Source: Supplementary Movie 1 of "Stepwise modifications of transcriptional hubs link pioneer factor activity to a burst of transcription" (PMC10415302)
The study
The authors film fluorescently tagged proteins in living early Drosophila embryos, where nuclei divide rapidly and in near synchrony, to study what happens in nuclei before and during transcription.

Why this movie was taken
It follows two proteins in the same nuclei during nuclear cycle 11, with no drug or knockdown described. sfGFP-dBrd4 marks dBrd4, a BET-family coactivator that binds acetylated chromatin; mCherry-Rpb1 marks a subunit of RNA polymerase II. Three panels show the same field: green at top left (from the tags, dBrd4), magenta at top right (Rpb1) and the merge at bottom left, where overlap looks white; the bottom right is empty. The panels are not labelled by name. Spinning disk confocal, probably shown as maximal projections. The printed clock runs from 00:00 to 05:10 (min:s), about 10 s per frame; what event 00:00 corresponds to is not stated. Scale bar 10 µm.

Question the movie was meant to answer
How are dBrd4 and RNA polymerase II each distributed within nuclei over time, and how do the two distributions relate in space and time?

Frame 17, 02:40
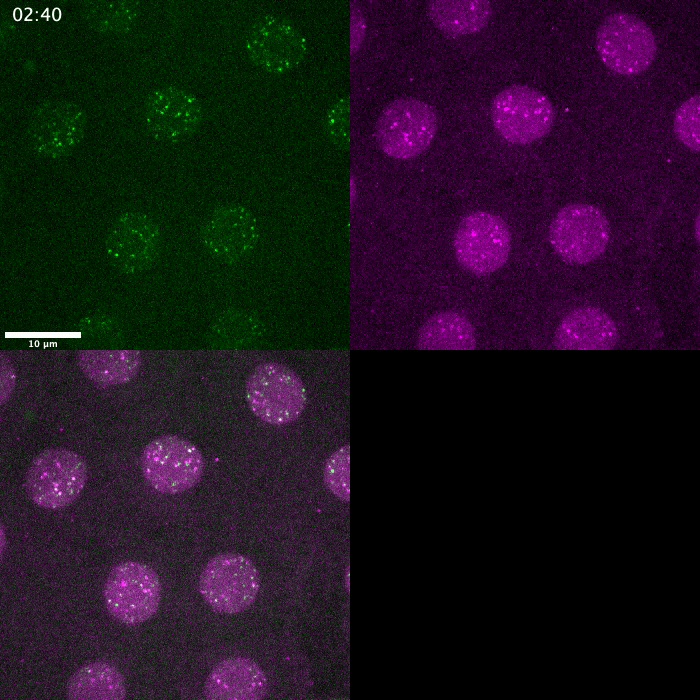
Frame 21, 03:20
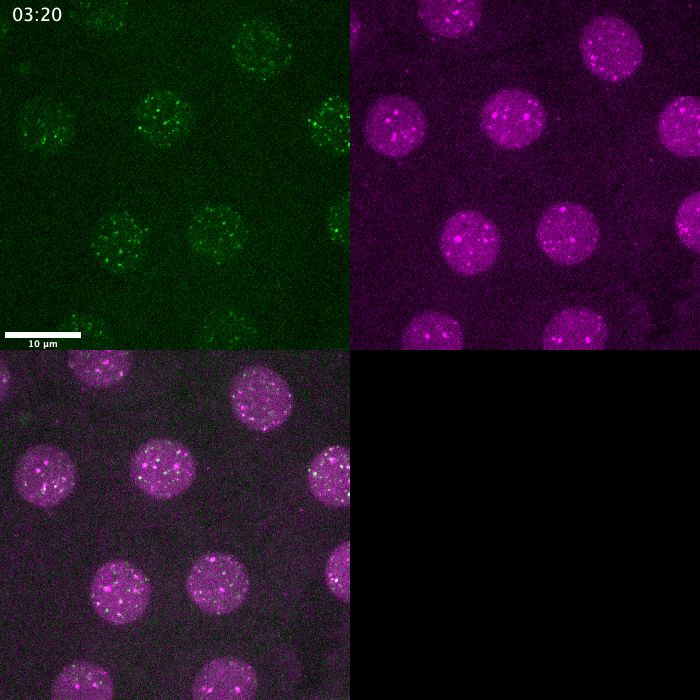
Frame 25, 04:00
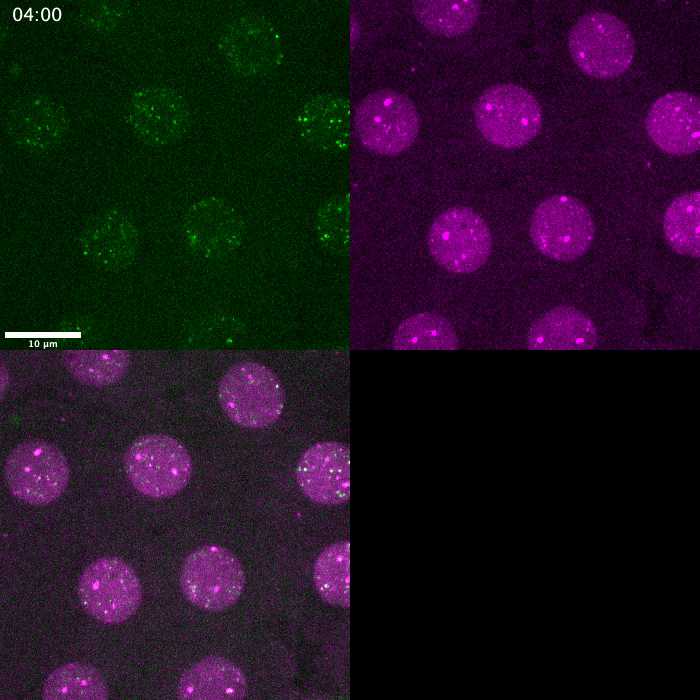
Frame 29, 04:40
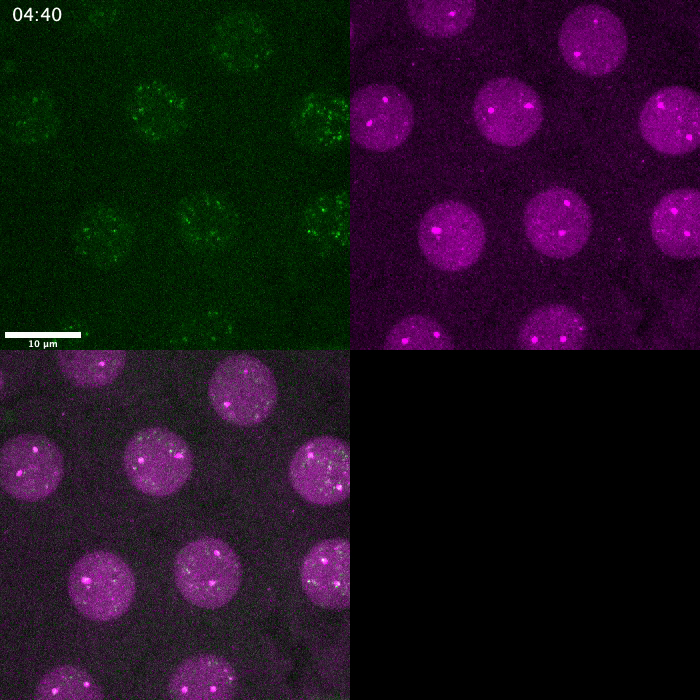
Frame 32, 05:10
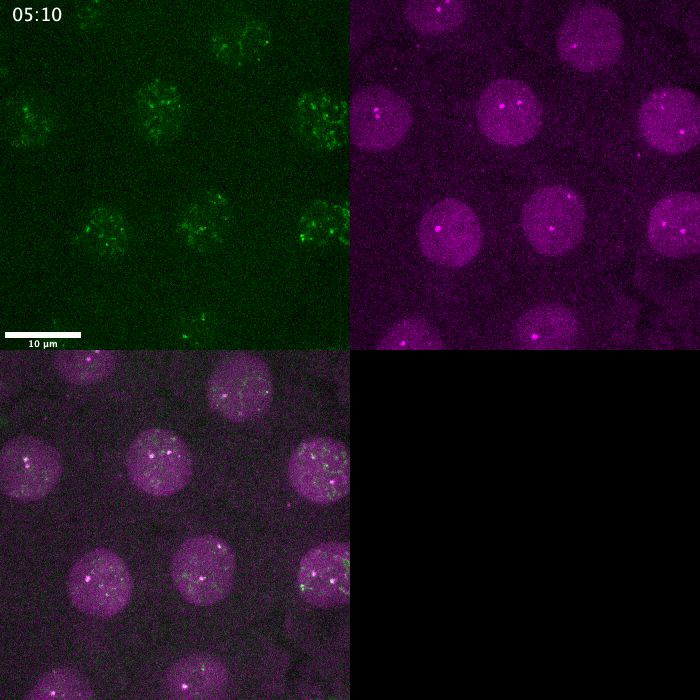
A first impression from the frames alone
Large polymerase clusters gain dBrd4 late, and dBrd4 stays as polymerase leaves. Frames: the large Rpb1 clusters start with modest dBrd4 and turn increasingly white in the merge from about 04:00. dBrd4 stays or strengthens at 05:00-05:10 while Rpb1 there shrinks. This reverses the dBrd4-first order seen at the small clusters. Known: other work places dominant dBrd4 clusters at histone locus bodies late in S phase of the next cycle. Inference: at these loci (probably histone genes) dBrd4 may accumulate as a result of transcription or acetylation during transcription, or be concentrated by compaction, instead of priming polymerase entry.

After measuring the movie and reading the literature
Brd4 builds up late at histone gene sites
In one early fly embryo, large polymerase clusters that match histone-gene bodies gradually collected the protein dBrd4 (10 of 11 clusters) while other dBrd4 dots faded, and kept it as polymerase started to leave at the entry to cell division; the paper and its follow-up already describe this order one cycle later.

What could not be tested comes first: this movie has no histone-locus marker, DNA marker, inhibitor or 3D data, so cause is borrowed from published work. And the claim that dBrd4 stays as polymerase leaves depends mostly on one frame.

Early fly nuclei assemble polymerase at many small clusters on ordinary genes and at one or two large bodies on the histone genes. At small clusters the coactivator dBrd4 comes first, polymerase follows, and both disperse. The first reader saw the large clusters do the opposite, and they do.

I followed eleven large clusters in eight nuclei of one embryo, chosen by polymerase alone. Polymerase reaches a plateau by about frame 24, while dBrd4 keeps climbing: 390, 689, 998, then 1330 units, rising in 10 of 11, 10 of 11 and 9 of 10 clusters. The dBrd4 half-rise comes after that of polymerase in 9 of 11. In the last frame dBrd4 is up and polymerase down in 9 of 10; one frame earlier this holds in only 6 of 11, and the dBrd4 change is not significant. Other dBrd4 dots fade in 7 of 8 nuclei from mid to late interphase, and smaller polymerase peaks lose dBrd4 in 8 of 8, so the gain is local. These movies were taken without emission filters, but cytoplasmic polymerase specks leak only 3% into green.

The source paper already reports this. It names histone locus bodies as dominant dBrd4 sites in late interphase and mitosis, and Supplementary Fig. 4 shows them 'initially marked by large Rpb1 clusters and later by dBrd4' in cycle 12. A follow-up describes it as part of a mitotic bookmark. Earlier work gives the identity of the large clusters and their behaviour in cycle 11.

The interpretation is half right. Histone locus identity, and dBrd4 not being a required primer, are well supported: trapping dBrd4 or blocking its bromodomains leaves these polymerase bodies. Acetylation fits, since dCBP is required for dBrd4 there and is enriched there late. Transcription as the cause is contradicted: blocking it does not reduce the bookmarks. Compaction may add to the last frame, when other dBrd4 dots also rise in 7 of 8 nuclei, but the earlier rise occurs while other dots fade and the four fully visible nuclei are still growing. Local compaction and replication are not excluded.

What is left as new is a cycle 11 time trace from one embryo, a modest refinement of a known result.

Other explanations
1. dBrd4 gathers as a RESULT of transcription: about 0.05. For: dBrd4 half-rise follows Rpb1 in 9 of 11 clusters. Against: alpha-amanitin from cycle 9 to 12 did not reduce Brd4 bookmarks (PMC12754778); dBrd4 clusters grow larger under it; the authors' reply says HLB dBrd4 became especially prominent after it. Not tested in cycle 11.
2. Compaction at mitotic entry: about 0.1 as main cause; about 0.5 that it adds to frame 32. For: at frame 32 dBrd4 outlines condensing chromatin, other dots also rise in 7 of 8 nuclei, and nuclear green SD rises 11.3 to 13.8 (frames 30 to 32). Against as main cause: between frames 23-26 and 29-31 other dots fall in 7 of 8 nuclei, and all 4 fully visible nuclei are still larger at frame 29 than at 21. Local compaction of the histone array is not excluded.
3. Replication doubling of the array: possible contributor, untested. Gain to frames 29-31 is about 2.6-fold and to frame 32 about 3.4-fold, but the baseline is near noise, so the excess over 2-fold is weak evidence.
4. mCherry bleed-through: under 0.02. The 10 s movies used no emission filters. Against: ratio 0.034 at 131 specks; green rises as magenta falls in 9 of 10 at frame 32.
5. Chance overlap of dots in projection: under 0.03; random positions and other dots fall.
6. Focus or display change: under 0.03; nuclear and background green are flat late.

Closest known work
Nearest: PMC10415302 (source, opened). Same order at HLBs with the same tags in cycle 12 (Supplementary Fig. 4). Differs only in cycle and in having no per-HLB trace.
PMC12754778 (opened, passages): dominant Brd4 clusters at HLBs in late S phase 12, intensifying and persisting in mitosis; CBP enriched at HLBs late; bookmarks independent of transcription.
PMC9667882 (opened, passages): in cycle 11 large RNAPII clusters at Mxc-positive HLBs appear after the small ones, grow through interphase, persist through prophase and decline in prometaphase. The passages read do not cover dBrd4.
PMC12236780 (abstract only): preprint of the bookmark paper.
PMC11702538 (abstract only): RNAPII at HLBs outside S phase; no Brd4 in the abstract.
Left as new: only the cycle 11 time trace (dBrd4 half-rise after Rpb1 in 9 of 11 clusters, one embryo).

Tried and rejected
Nucleus 10 gave a huge dBrd4 signal because the scale bar overlaps it; excluded. A weak second track in nucleus 2 was dropped: its dBrd4 does not rise, but it is also a weak Rpb1 peak (3 at frame 32), so it may be a lost track or a different locus; a four-frame track in nucleus 10 and a second nucleus 15 or other incomplete edge tracks were also outside the set. Bleed-through rejected. 'dBrd4 already stays while Rpb1 falls at 05:00' was tested and is only 6 of 11. Whether dBrd4 visits HLBs before Rpb1 is unsettled: early values (about 300-450) lie within the spread of random positions (SD about 300), and 1 of 11 clusters has an earlier dBrd4 half-rise. Tracking was 2D nearest-peak; some early links may be wrong. One cluster's link at frame 32 is missing, hence N = 10 there.

